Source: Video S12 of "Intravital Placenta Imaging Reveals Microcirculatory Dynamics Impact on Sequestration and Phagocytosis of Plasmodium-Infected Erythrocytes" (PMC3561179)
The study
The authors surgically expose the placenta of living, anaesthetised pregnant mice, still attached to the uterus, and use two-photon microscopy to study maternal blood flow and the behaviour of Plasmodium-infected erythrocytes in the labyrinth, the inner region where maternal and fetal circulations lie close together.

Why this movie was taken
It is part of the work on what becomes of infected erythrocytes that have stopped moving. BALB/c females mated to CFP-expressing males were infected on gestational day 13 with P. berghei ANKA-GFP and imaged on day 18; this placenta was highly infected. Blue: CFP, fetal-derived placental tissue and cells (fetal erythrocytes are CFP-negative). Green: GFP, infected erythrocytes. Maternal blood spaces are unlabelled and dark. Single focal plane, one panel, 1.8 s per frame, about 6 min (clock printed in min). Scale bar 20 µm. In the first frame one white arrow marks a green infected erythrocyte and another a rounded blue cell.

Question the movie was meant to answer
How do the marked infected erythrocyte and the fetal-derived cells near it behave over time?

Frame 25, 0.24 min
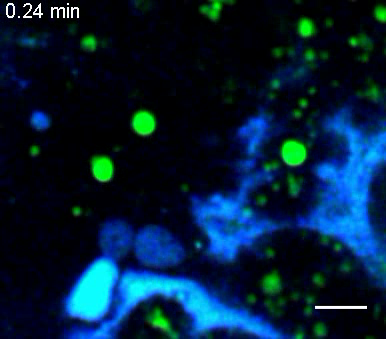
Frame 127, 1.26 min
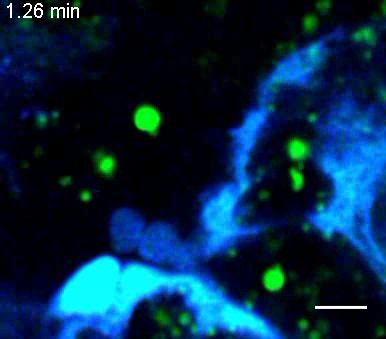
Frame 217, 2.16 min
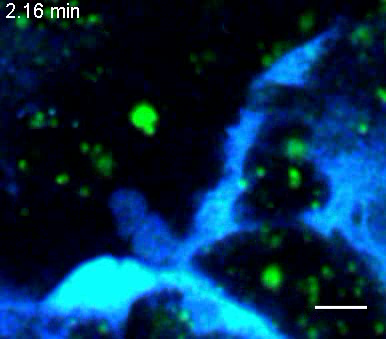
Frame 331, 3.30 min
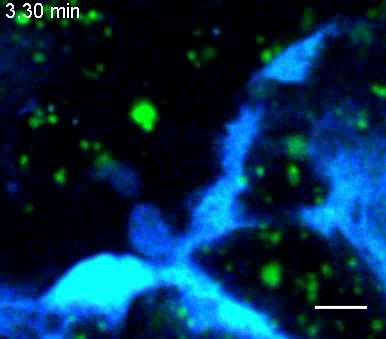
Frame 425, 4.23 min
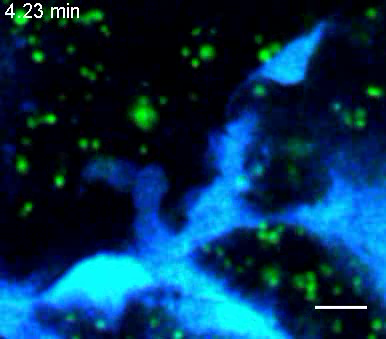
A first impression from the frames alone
The fetal lobe jumps to the parasite and becomes a tapered wedge, as if under tension. Frames: at frame 238 the lobe is a round knob on its partner. At 255 it is a wedge, narrow toward the GFP-positive erythrocyte and necked where it leaves its partner; at 272-289 the taper reaches the GFP signal. Surrounding trophoblast is similar at 238 and 255, so depth motion alone does not explain the change. Inference: tapering at both ends suggests a soft body stretched between two attachments, one perhaps the lodged erythrocyte or something beside it. The notes considered a push by blood or recoil at the base; a pull from the parasite end would also give this shape and speed. If so, the erythrocyte would be a mechanical anchor as well as a target.

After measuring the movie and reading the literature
Fetal cell lunges at parasite; pull not supported
In one living infected mouse placenta a fetal cell lunged about 8 micrometres towards a stationary infected red cell in roughly 10 seconds, and its lack of thinning and the sideways shove of a neighbouring particle look more like pushing forward than being pulled, though the force was never measured.

What was not tested comes first: no force, tether, membrane or plasma flow can be seen in this single-plane movie, so every statement about mechanism is inference from one placenta.

The jump is real. The movie holds each 1.8 s image for three frames and the focal plane rises and falls, so images were compared at matched background depth. The lobe's leading edge advances from 33.8 to 41.5 um, while 3 of 3 control pairs change by about 1 um. The end facing the infected cell then narrows in 12 of 12 matched pairs; the base ratio does not change, and part of the taper follows depth.

Tension is not supported, though not excluded. A soft body drawn between two attachments should lengthen and thin. The lobe lengthens in 10 of 12 pairs but thins in only 2 of 12. A parked green particle beside its path is displaced by at least 4 um in 19 of 20 before/after pairs and 0 of 45 before/before pairs, as if shouldered aside by an advancing body; a local pulse of fluid could also do this. It is one particle and one event. The infected cell does not shift toward the lobe in 6 of 6 in-focus comparisons, but a rigid anchor would not shift either. About 6 um separated the two before the jump, with no visible link, and clear overlap came later.

The neighbouring lobe also lunges, by 12-19 um in 22 of 22 depth-matched pairs, mostly within two images, with no GFP within 5 um of its arriving tip. This weakens the need for a parasite anchor, but less than I first thought: a small green spot lies 5-8 um away, and the tip comes to rest against the first lobe. So both lobes lunge, but neither lunge is proved target-free.

I favour self-driven protrusion (about 60%), with flow (15%), a tether (12%), a squeeze at the base (8%) and focus alone (5%) behind it. None of five other movies, sampled by eye, shows a comparable jump, but brief events could be missed.

The paper prints the interval in Figure 8C, 144 and 151 s, and calls it active migration followed by engulfment. Trophoblasts protruding into maternal blood and pressure-driven protrusion in migrating cells are known. What is left is the abrupt time course, the second lunge and the displaced particle: a modest, single-movie addition to an event already published. Dimming of the infected cell follows depth and is not by itself evidence of uptake.

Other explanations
Tether or pull from the infected cell (about 12%). For: direction, taper in 12 of 12 pairs, a still infected cell is compatible with a rigid anchor. Against: no link seen, about 6 um prior gap, no thinning in 10 of 12 pairs, bystander pushed aside in 19 of 20 pairs. Not tested: tether label, laser cut.

Flow or pressure pulse (about 15%). For: speed; the bystander's displacement alone would also fit a local pulse. Against: median residual of surrounding spots 0.4-0.9 um. No plasma tracer.

Focus or breathing motion alone (about 5% for the jump; likely part of the taper). Against: matched-depth step of about 8 um versus 0.8-1.2 um in controls.

Squeeze or recoil at the trophoblast base (about 8%). The base changes through the movie; I isolated no step coincident with the jump, but did not measure it well.

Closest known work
Nearest, opened: PMC3561179, the same event, reported as active migration and engulfment; left over are the abrupt time course, the second lobe's lunge, the bystander displacement and the failed test of tension. PMC6305765 (opened, passages): mononuclear trophoblasts protrude into maternal blood spaces; cultured trophoblasts take up infected cells; no live kinetics in passages read. PMC3989058 (opened, passages): review of pressure-driven blebs in migration; other cells, cortex imaged. PMC3791455 (search abstract only): macrophage filopodia hold surface-bound bacteria until a lamellipodium protrudes underneath; in vitro, different target. Checks returned no paper on a fetal cell pulled by a lodged infected erythrocyte.

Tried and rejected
My earlier statement that the second lobe lunged into space with no target is withdrawn: a check found a small green spot 5-8 um from its tip and the first lobe lies alongside. Matching of all faint green spots was swamped by specks and redone with a higher threshold, still with mismatches. Bystander tracking after image 95 may switch spots and is unused. Pooled infected-cell displacement over all depths was too broad (interquartile -0.87 to +0.32 um); only in-focus pairs used. The spot near the second lunge is lost in depth excursions and was not used as a displaced bystander. The later horn pointing at lumen (images 166-175) was seen by eye only and carries little weight.

